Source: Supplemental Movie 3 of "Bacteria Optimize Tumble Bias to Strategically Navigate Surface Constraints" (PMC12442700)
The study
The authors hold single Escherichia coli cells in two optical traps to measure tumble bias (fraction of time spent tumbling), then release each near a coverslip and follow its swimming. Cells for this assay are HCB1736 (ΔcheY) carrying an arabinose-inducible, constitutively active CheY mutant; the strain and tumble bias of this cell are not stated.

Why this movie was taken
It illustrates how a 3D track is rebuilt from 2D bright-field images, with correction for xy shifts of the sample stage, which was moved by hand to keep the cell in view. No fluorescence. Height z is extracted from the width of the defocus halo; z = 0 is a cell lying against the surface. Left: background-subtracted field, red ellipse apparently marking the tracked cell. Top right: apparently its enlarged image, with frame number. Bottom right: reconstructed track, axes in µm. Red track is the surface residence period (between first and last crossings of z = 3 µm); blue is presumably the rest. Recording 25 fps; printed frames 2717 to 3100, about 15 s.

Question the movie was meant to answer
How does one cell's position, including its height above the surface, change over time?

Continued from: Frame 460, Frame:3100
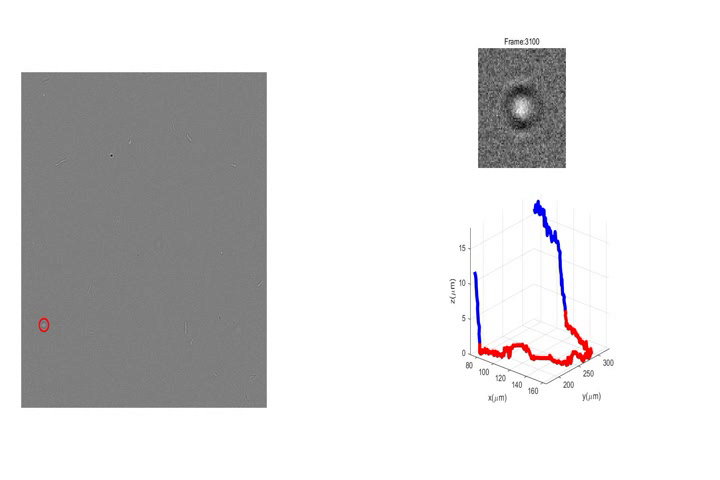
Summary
An *E. coli* cell swims by turning helical flagella with proton-driven motors. Counterclockwise rotation bundles the filaments and pushes a run, while clockwise switching loosens the bundle and reorients the cell. Here an always-active CheY mutant should set how often that happens.

The cell first dived from z near 11 to 12 µm to the glass in about 0.65 s and was flattened against it by about 1 s (frame 2741). It then ran along the surface until about 12.5 s, mostly at 15 to 22 µm/s, with its body wobbling about its heading. It slowed to about 11 µm/s near 1.5 to 2 s, and at about 3 to 4 s it lifted by 1 to 1.5 µm with one pole tipped, but settled again. Its path bent several times and to both sides: at about 4 to 5 s with a slowing and erratic body swings that suggest a weak tumble, near 6.5 to 7.5 s in a slowed swerve and return, near 8 and 9 s with little slowing, and near 11.7 s with a slowing. From about 12.4 s one pole tipped out of the surface plane and the cell climbed away. It soon levelled, perhaps by tumbling, and ended near z = 15 to 16 µm at 15.3 s. Motor direction and bundle state are inferred, because the filaments are unseen.

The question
The cell's position changed in three phases: a steep descent, a long surface run with z mostly within about 1 µm of the glass, and an oblique escape. The movie answers this clearly at that scale. Between its first and last passage through z = 3 µm it stayed about 12 s. Frames 2717 to 2741 show the descent, 2745 to about 3027 the residence, and 3053 and 3100 the escape. Frames 2776 and 2907 show why stage correction matters: large jumps shared with stuck specks do not enter the track.

Finer height changes are answered only partly. The lift at 3 to 4 s is supported by both the track and the thinning image, but smaller ripples are not: body tilt alters the halo, the oblique plot mixes sideways travel with height, and the fainter halo above about 10 µm makes z noisier. One cell with unstated tumble bias cannot show how tumbling affects residence.

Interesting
1. The body swings by 45 to 60° between frames yet usually keeps its heading, and its width of swing varies: narrow (10 to 20°) in the straightest runs, up to about 85° in the slow turn at 4 to 5 s. This probably means a body set at an angle to a bundle whose alignment changes over time. I am fairly confident of precession, but not of its rate or cause; in other work the bodies of trapped, running cells rotate about 10 times a second (PMC3917375), too fast for 25 fps to follow well. Labelled flagella filmed at several hundred frames per second would test it.

2. The cell travelled roughly 200 µm along the glass without completing a circle, although non-tumbling *E. coli* circle clockwise beside a solid wall in other work (PMC4438609). Its bends went both ways, which a steady wall torque would not produce. Intermittent turns, perhaps from brief clockwise switching, or a varying gap from the wall could explain this. The lack of circling is clear, the cause uncertain. Comparing path curvature in uninduced, smooth-swimming cells, with gap measured by evanescent-wave imaging, would help.

3. One pole tipped off the glass twice, at about 3 to 4 s without escape and at about 12.4 s with it. Tipping alone is therefore not enough. Before the real escape the body swung sharply and lost forward speed, whereas the first time it kept swimming near 20 µm/s for most of the lift. A tumble may have pitched it outward before the bundle re-formed. My confidence is moderate to low, since precession or a nearby object could do the same, and other work finds that walls suppress tumbles in still fluid (PMC5082759). Imaging labelled filaments during many escapes, across arabinose doses, would test this.

